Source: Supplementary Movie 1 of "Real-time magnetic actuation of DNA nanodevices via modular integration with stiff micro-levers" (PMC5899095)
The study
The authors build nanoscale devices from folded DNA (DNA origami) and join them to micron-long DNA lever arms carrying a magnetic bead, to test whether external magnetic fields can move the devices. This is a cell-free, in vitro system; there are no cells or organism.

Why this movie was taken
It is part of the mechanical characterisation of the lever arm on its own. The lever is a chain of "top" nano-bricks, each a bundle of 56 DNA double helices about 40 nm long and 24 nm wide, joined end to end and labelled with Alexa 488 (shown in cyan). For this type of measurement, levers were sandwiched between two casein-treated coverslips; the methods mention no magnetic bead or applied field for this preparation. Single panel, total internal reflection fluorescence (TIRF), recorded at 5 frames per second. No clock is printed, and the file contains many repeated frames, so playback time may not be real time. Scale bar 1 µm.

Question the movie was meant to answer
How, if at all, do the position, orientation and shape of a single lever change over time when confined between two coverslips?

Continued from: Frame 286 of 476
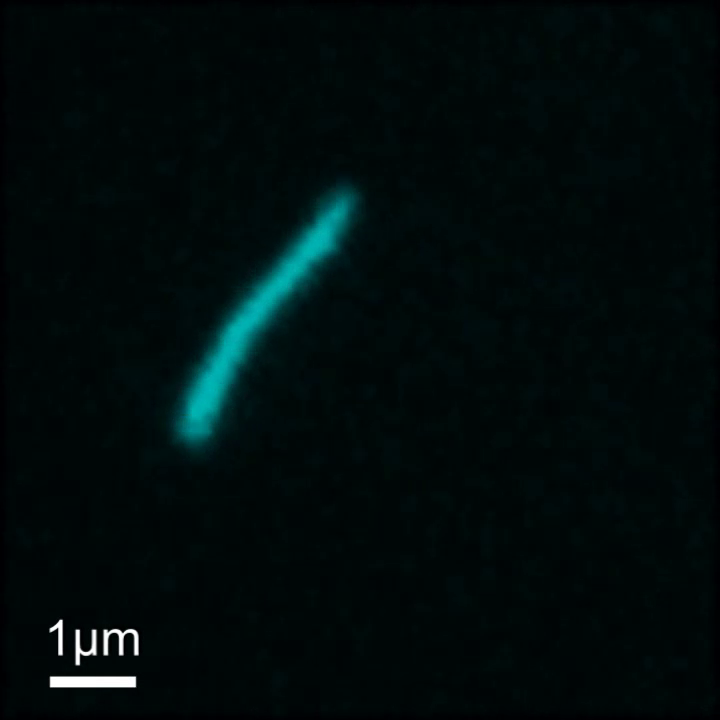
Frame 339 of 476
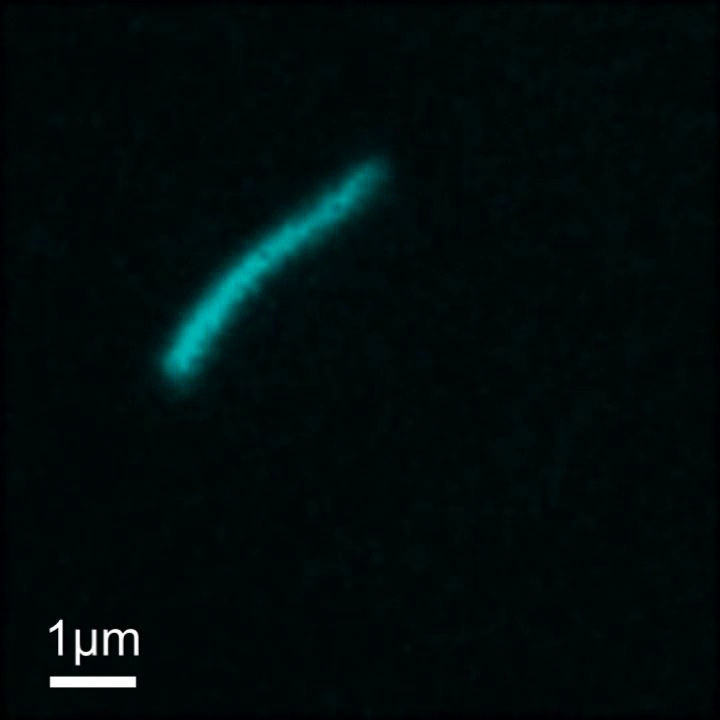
The lever keeps diffusing as an untethered rod, with two separate swings on either side of a mostly lengthwise excursion. It first turns about 12° as the far end sweeps roughly 0.6 µm and the curved-half end moves little, then swings almost all the way back. With a few small reversing turns it advances about 0.7 µm toward its far end, drifts slightly sideways, and finally turns 10–12° while sliding back nearly 0.5 µm, most of that turn coming in a single step. The reversals of both angle and slide suit thermal kicks better than steady flow or shear.

The first swing briefly flattens the arc into a faint S, but the bow is back to about 0.2 µm, in its usual sense, within two views. It flattens and recovers again later. Such quick returns favour built-in curvature. The last swing keeps the arc, so turning alone does not straighten the chain.

The far half stays fainter in the later views, probably because it tilts slightly out of the evanescent field; uniform bleaching would dim both halves. End-to-end distance stays near 3.3 µm, so the joints hold.

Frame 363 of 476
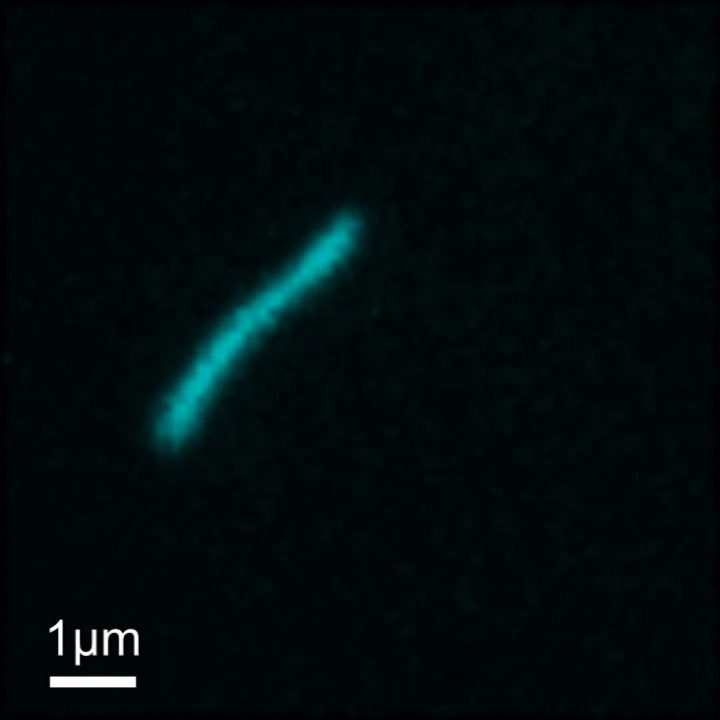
The lever turns, then slides toward its curved-half end, as thermal kicks would drive an untethered rod. It first drifts about 0.2 µm broadside and turns 2–3° further in its previous direction. It then swings about 8° the other way, more than half of it in one quick step in which the far end moves sideways while the curved-half end hardly moves. Two slides of roughly 0.3 µm, mostly lengthwise, follow, separated by a pause and by a turn of about 5° back and then partly forward again. The net shift is nearly 0.7 µm, with a 4° turn. This continues the earlier slide toward the curved-half end, but the stop-start pace fits diffusion at least as well as weak flow.

The bow deepens to over 0.2 µm before the swing, then drops to about 0.1 µm and rises again as the far half curves back and the shallow S returns. Its sense never flips, so a built-in bend still fits best.

The far half regains brightness as the curved-half end dims. That supports see-saw tilting in the evanescent field over lasting brick or dye loss. End-to-end distance stays near 3.2–3.3 µm.

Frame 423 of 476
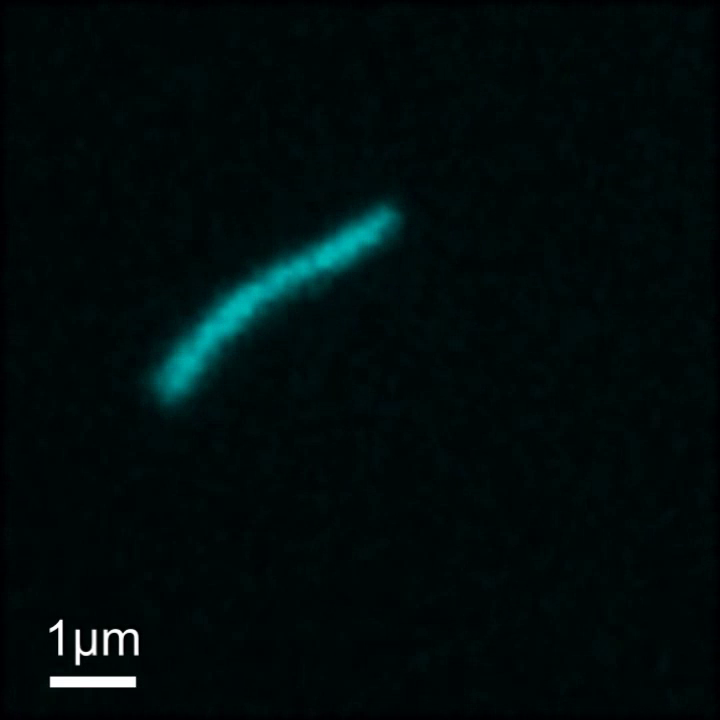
The lever stays untethered, moving broadside, then lengthwise, and finally rotating, as expected if thermal kicks drive position and angle separately. It first wanders about 0.25 µm sideways, then slides roughly 0.55 µm toward its far end with only small, reversing turns. That reverses the previous slide toward the curved-half end and again weakens steady flow as the cause. The chain then swings about 17° over several successive views, slowing at the end. The curved-half end sweeps about 0.6 µm one way and the far end about 0.4 µm the other, so the lever turns about a point near its middle, with neither end anchored.

The bow varies between about 0.1 and 0.25 µm, staying in the same sense through the swing, with the far half still slightly reverse-curved. If this average bend is built in, only the fluctuations around it, a few hundredths of a micron, reflect flexibility. Their small size suggests a persistence length many times the lever's length, though each exposure averages out faster bends, so the rod may be more flexible than it looks. End-to-end distance stays near 3.2–3.3 µm, with the joints intact.

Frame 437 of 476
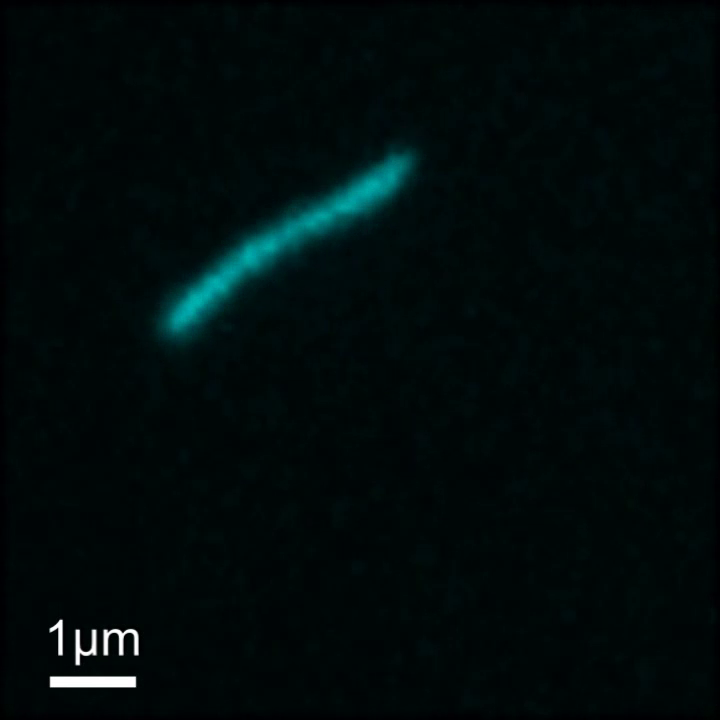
The lever rocks while the whole chain drifts, again as thermal kicks would drive an untethered rod. It first turns about 3° back against its previous swing, then turns 8–9° in the direction of that swing. During this second turn the curved-half end sweeps about 0.5 µm while the far end moves only about 0.2 µm, the opposite of several earlier swings, so neither end is a favoured pivot. The far end then catches up, leaving a net turn of only 2–3° and a shift of about 0.7 µm, lengthwise and sideways in similar amounts.

The bow stays near 0.15–0.2 µm until the far end catches up, then eases to little more than 0.1 µm while the S-shaped part of the bend remains. A bent rod rolling about its long axis would also look straighter, but its arc and its S should shrink together. Losing mostly the arc therefore points to in-plane flexing. A built-in arc that never flips sides also implies limited rolling, probably because the coverslips keep its bend plane flat. End-to-end distance stays near 3.2–3.3 µm.

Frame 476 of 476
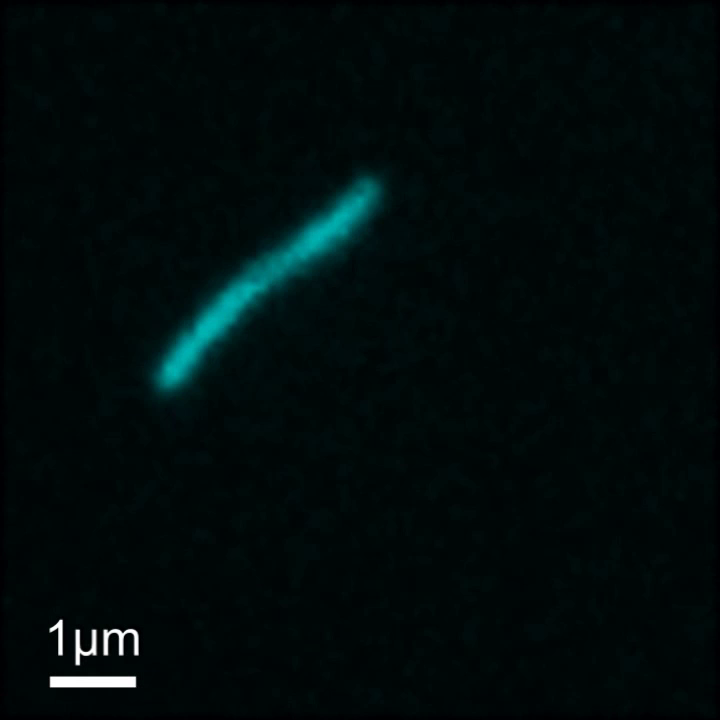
The lever rocks, then swings back while sliding, still a free rod driven by thermal kicks. It turns 3–4° one way and about 11° back, advancing slightly and then sliding roughly 0.6 µm toward its curved-half end, and continues that way and sideways. It finally swings about 15°, its ends sweeping in opposite directions, and partly slides back. The net turn is about 8°, the net shift roughly 0.5 µm. The whole lever blurs and dims late in the fast slide, the curved-half end recovering last, which fits motion blur with lifting or tilting in the evanescent field rather than brick loss.

The bow varies between about 0.1 and 0.25 µm in its usual sense, with the shallow S clear again at the end. Across the movie the bow loses most of its memory within one or two views yet never changes sides, so a slow thermal bend cannot explain it and most of the average shape is built in. The fluctuations around that shape, about 0.04 µm, would give an apparent persistence length of several hundred microns, an overestimate because each exposure averages fast bends. A review reports more than 20 µm for levers of this design (PMC9494703). Position and angle wander while shape and span barely change, as a torque-transmitting arm needs, though no torque was tested here.

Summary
The lever is a cell-free DNA rod of about 80 crosslinked nano-bricks. With no visible drive, its motion is best explained by water molecules striking it, while the coverslips hold it nearly in plane and add drag. Times are frame numbers. Each distinct view is repeated two or three times in a regular pattern, so at the stated 5 frames per second the roughly 200 distinct views span about 40 s.

By frame 25 the lever had moved and flexed, so it was not firmly attached. By frame 80 it had turned about 17° from its starting angle, and by frame 157 its centre lay about 2.6 µm from where it began. It made large swings before frames 145, 253, 286 and 423, several with both ends sweeping in opposite directions. Its orientation wandered over almost 50° in all and passed close to its first angle several times. It ended about 2.4 µm from its start with a net turn near 5°.

The chain stayed 3.1–3.4 µm end to end throughout, without lasting kinks or gaps. It varied between a shallow arc and a shallow, nearly straight S. Its signal faded by roughly a third overall, probably mostly through bleaching, with uneven dimming on top as it tilted or moved.

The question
The movie answers clearly for this one lever, but only partly for mechanics. Position changes freely: frames 1, 80 and 157 show the centre displaced by microns, and later slides reverse. Orientation wanders both ways, as frames 1, 157 and 476 show. The mean squared turn grows in proportion to elapsed time, as rotational diffusion should. Displacement grows slightly faster than that, so weak variable flow may contribute. Shape changes only modestly: the bow ranges from below 0.1 µm (during the swing before frame 169) to about 0.25 µm, and the span is conserved. This fits thermal diffusion of a stiff, untethered rod. One lever, viewed with exposures that may average fast bends, does not yield a reliable persistence length, and torque transmission was not tested.

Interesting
First, the bend is built in. The arc kept the same sense in every view and peaked near two-fifths of the way along, with the far half's slight reverse curve. Its depth lost most of its memory within one or two views, so a slowly relaxing thermal bend would have flipped. Slightly misfitted joints probably set this shape, so stiffness should be measured from deviations around the mean. I am fairly sure of the built-in bend, less so of its cause. Tracking many levers and comparing them with electron micrographs would test whether the shape is shared.

Second, the lever rolled little about its long axis. When the arc flattened, the S-shaped part of the bend did not shrink with it, so the changes are mostly in-plane flexing. Confinement could hold the bend plane flat. My confidence is moderate. Varying the coverslip gap and placing a second dye on one face would reveal roll.

Third, the lever turned only about 3° between views, against roughly 25° expected per 0.2 s in bulk water, which corresponds to some 65 times more rotational drag. Theory for one nearby wall gives only a few-fold increase even at gaps of 5–10 nm, so two close walls, friction with the casein layer or brief sticking may contribute. My confidence in slowed rotation is moderate and in its cause low. Measuring rotation at several gap heights and with other surface coatings would decide.

